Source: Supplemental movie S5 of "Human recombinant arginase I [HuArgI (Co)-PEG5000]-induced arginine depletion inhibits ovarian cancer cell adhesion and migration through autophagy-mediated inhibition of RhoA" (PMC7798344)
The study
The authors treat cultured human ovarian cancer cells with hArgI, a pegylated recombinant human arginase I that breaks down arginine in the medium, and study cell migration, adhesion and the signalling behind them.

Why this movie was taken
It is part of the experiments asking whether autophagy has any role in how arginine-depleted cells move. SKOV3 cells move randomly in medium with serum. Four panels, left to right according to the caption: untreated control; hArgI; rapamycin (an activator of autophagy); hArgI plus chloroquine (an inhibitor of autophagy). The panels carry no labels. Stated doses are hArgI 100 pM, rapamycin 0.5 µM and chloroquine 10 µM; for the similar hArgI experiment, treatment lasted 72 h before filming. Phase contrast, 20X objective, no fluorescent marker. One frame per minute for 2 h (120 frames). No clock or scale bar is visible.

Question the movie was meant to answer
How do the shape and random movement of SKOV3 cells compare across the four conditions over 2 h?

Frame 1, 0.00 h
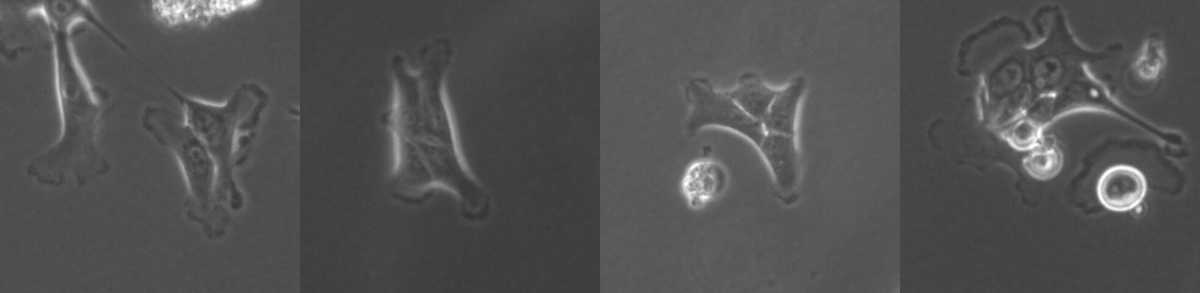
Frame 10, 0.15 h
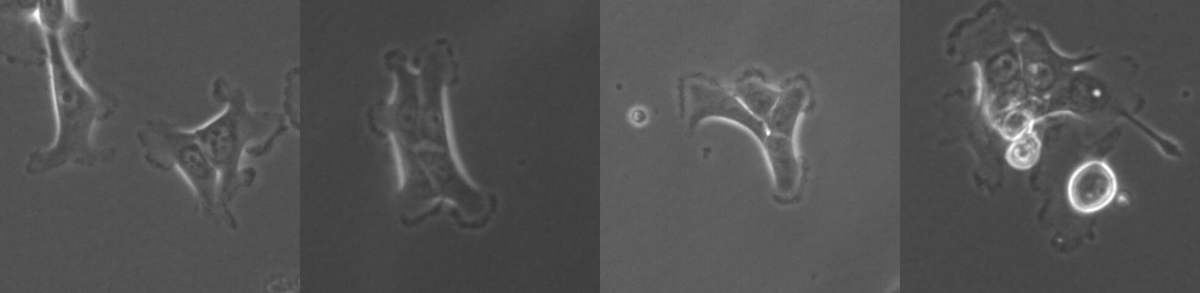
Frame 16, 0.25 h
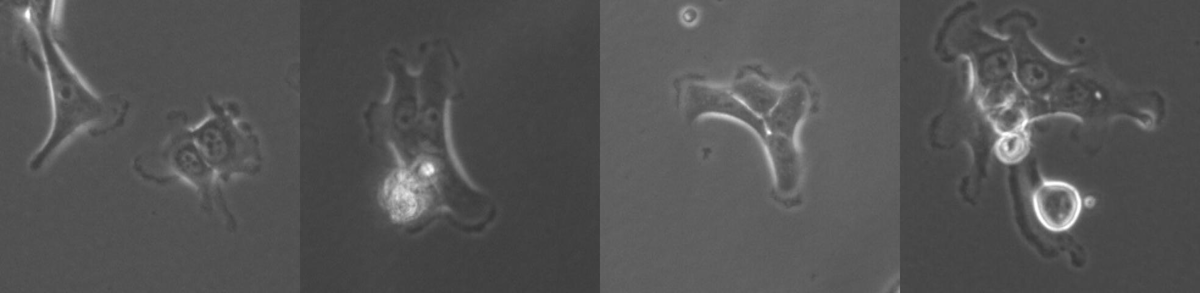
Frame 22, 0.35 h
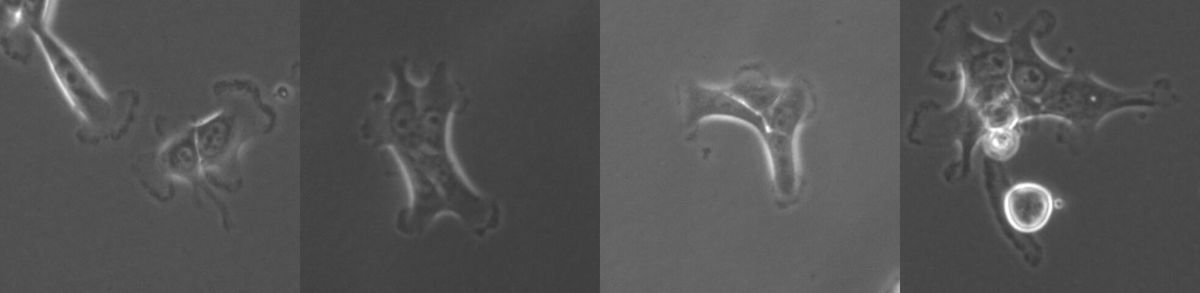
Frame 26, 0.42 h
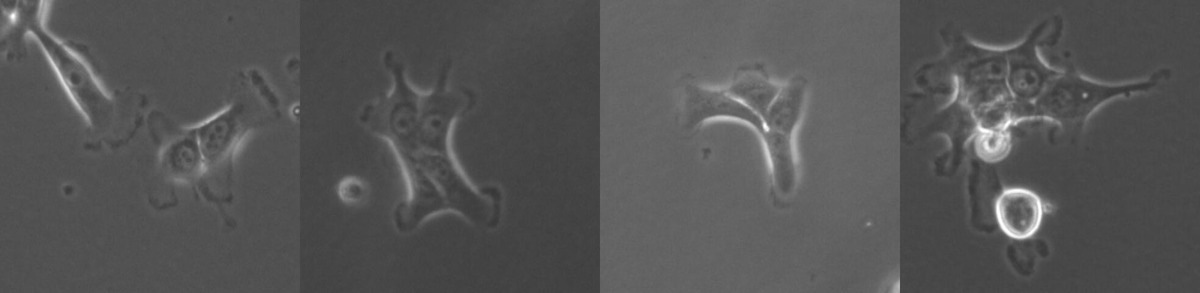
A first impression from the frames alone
The protrusive front circulates around the gliding cell in one rotational sense, about twice in 2 h. Seen: the notes treat each change of front as a separate competition between sheets, but in sequence the dominant lamella moves counter-clockwise as displayed. It lies on the group-facing side early, underneath by about 0.55-0.65 h, on the outer side by 0.79 h, above by 0.9 h and above on the group side by about 1.0 h. It then reappears at the lower outer side (1.1-1.2 h), the outer side (1.3-1.4 h), above (1.65 h) and back toward the group (1.9-2.0 h). The body's heading turns the same way, with a stall at about 1.0-1.35 h. Inference: this could be a laterally travelling protrusion wave or a chiral bias in actin flow, rather than random front switching. Circulating edge waves and chiral actin organisation are known in other cells. The stall might be the wave being held while two ends are anchored. It is one cell, two fronts coexist at times, and a same-sense sequence can arise by chance.

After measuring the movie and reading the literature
A cancer cell's leading edge slides around it
In one drug-treated ovarian cancer cell the thin crawling sheet slid counter-clockwise (as displayed) around the rounded body for about 50 of 120 minutes, with no preferred direction afterwards, and a cell in another movie slid its front first one way and then the other.

What counts against the claim comes first. The movie has one suitable cell, and one-way circulation holds for only one stretch of it. After frame 76 shifts of the front show no preferred sense, and before frame 25-30 the bias is weak. 'About twice' is a by-eye linking: an automatic tracker of the strongest front jumps backward at two splits and gives under one net turn, which shuffled data often match. With the body's own slow rotation subtracted, the whole-movie bias nearly vanishes. The decisive tests, actin or Rac imaging in many isolated chloroquine-treated round cells, cannot be run here.

What remains is real. The cell is rounded and bright, with a thin lamella ending in a dark ruffling rim. From about frame 25 to 75 individual protrusions slide sideways around it, counter-clockwise as displayed. A small one passes from lower right through the right side to upper left in about 18 minutes. A broader one follows in parallel and opens into a wide sheet above the cell by frame 55. In this stretch 10-11 of 11-12 non-overlapping shifts are counter-clockwise, at 7-10 degrees per minute. Allowing for the choice of window, a shuffled null reaches this with P 0.003. An attached bleb turns at about 3 degrees per minute, and 4-7 degrees per minute remain after subtracting it, so here the lamella moves past the body rather than being carried by it.

The fastest sliding occurs while the cell is clear of its neighbours. At about frames 59-61 the sheet meets the group, its upper part is pinned and becomes a tail, and a lower lobe enlarges. That this lobe is the same front, or that contact causes the stall, is inference.

Fixed handedness is not supported. In the S6 control cell a front slides clockwise and then counter-clockwise, with no clear net bias; a cell in S1 has no counter-clockwise bias. Neither has chloroquine, and the image could be mirrored, so chirality is unlikely rather than excluded. The control also suggests lateral sliding is ordinary SKOV3 behaviour, not a drug effect, though two cells cannot settle it.

The paper plots only speed, adhesion and RhoA activity for these conditions. The nearest paper opened models travelling waves and a turning instability; Caco-2 rotation is intracellular and always one-handed. What is left as new is a single example: two lamellar fronts sliding in parallel around a rounded migrating carcinoma cell. A sustained wave is plausible, but a correlated random turn is not ruled out.

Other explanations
1. Chance run of same-sense turning in a randomly steering cell, aided by the neighbouring group (about 0.25). For: n = 1; bias in one stretch only; net-turn null P 0.24; splits and stall coincide with contact. Against: protrusions slide rather than jump; windowed null P 0.003; fastest when free. A sustained wave and a correlated random turn are not fully separable in one cell.
2. Body rolling that carries the lamella (about 0.08 as sole cause). For: bleb turns CCW; subtracting it removes most of the whole-movie bias. Against: in f25-75 4.2-6.6 deg/min remain after subtraction.
3. Fixed-handed chiral actin bias (about 0.06). For: lamella, body and heading agree for a time. Against: bias stops after f76; the S6 control slides both ways; the S1 cell is not CCW. Different treatments, mirroring unknown, so not excluded.
4. Imaging artefact (below 0.01): checks.

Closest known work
Nearest opened: PMC6799977 (keyword passages). A reaction-diffusion and mechanics model with Dictyostelium data in which travelling waves set migration mode; it simulates a 'turning instability' and mentions another model in which excitations travel laterally along the membrane. Same: turning or laterally travelling fronts. Differs: not a rounded carcinoma cell with a lamella sliding past its body.
PMC12387757 (keyword passages): isolated Caco-2 nucleus and cytoplasm rotate clockwise from above, about 50 deg/h, always one sense. Same: single carcinoma cell rotation. Differs: intracellular, migrating cells excluded, fixed handedness.
PMC7380942 (keyword passages): Rho/Rac waves from front to rear in migrating cells. Differs: not around the perimeter.
PMC3305346 (not opened; abstract opening): curvature waves from front to back in Dictyostelium. Differs: organism, direction.
PMC5010735 (not opened): run-and-tumble reorientation in zebrafish progenitors.
Left as new: only the single example in SKOV3, with two fronts sliding in parallel faster than the body. Circus movements and lamellipodial pivoting are recalled leads not reached by my searches.

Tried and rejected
First body tracking lost the cell after f71; redone with anchors. Overlapping lag-4 counts (78 CCW, 34 CW) replaced by non-overlapping ones. Single-ridge tracker kept as an unfavourable result. Automatic kymographs of S6 panels 1, 3 and 5 rejected (47 of 98, 4 of 35 and 24 of 82 frames missed; faint rims, shifts at the search limit); their apparent CW values are not used. S6 control redone with hand anchors. Bleb angles after about f45 rejected as tracker jumps. My earlier by-eye reading of large CW then CCW turns in the S6 control is narrowed to the visible bands. SKOV3 wave search found nothing comparable.

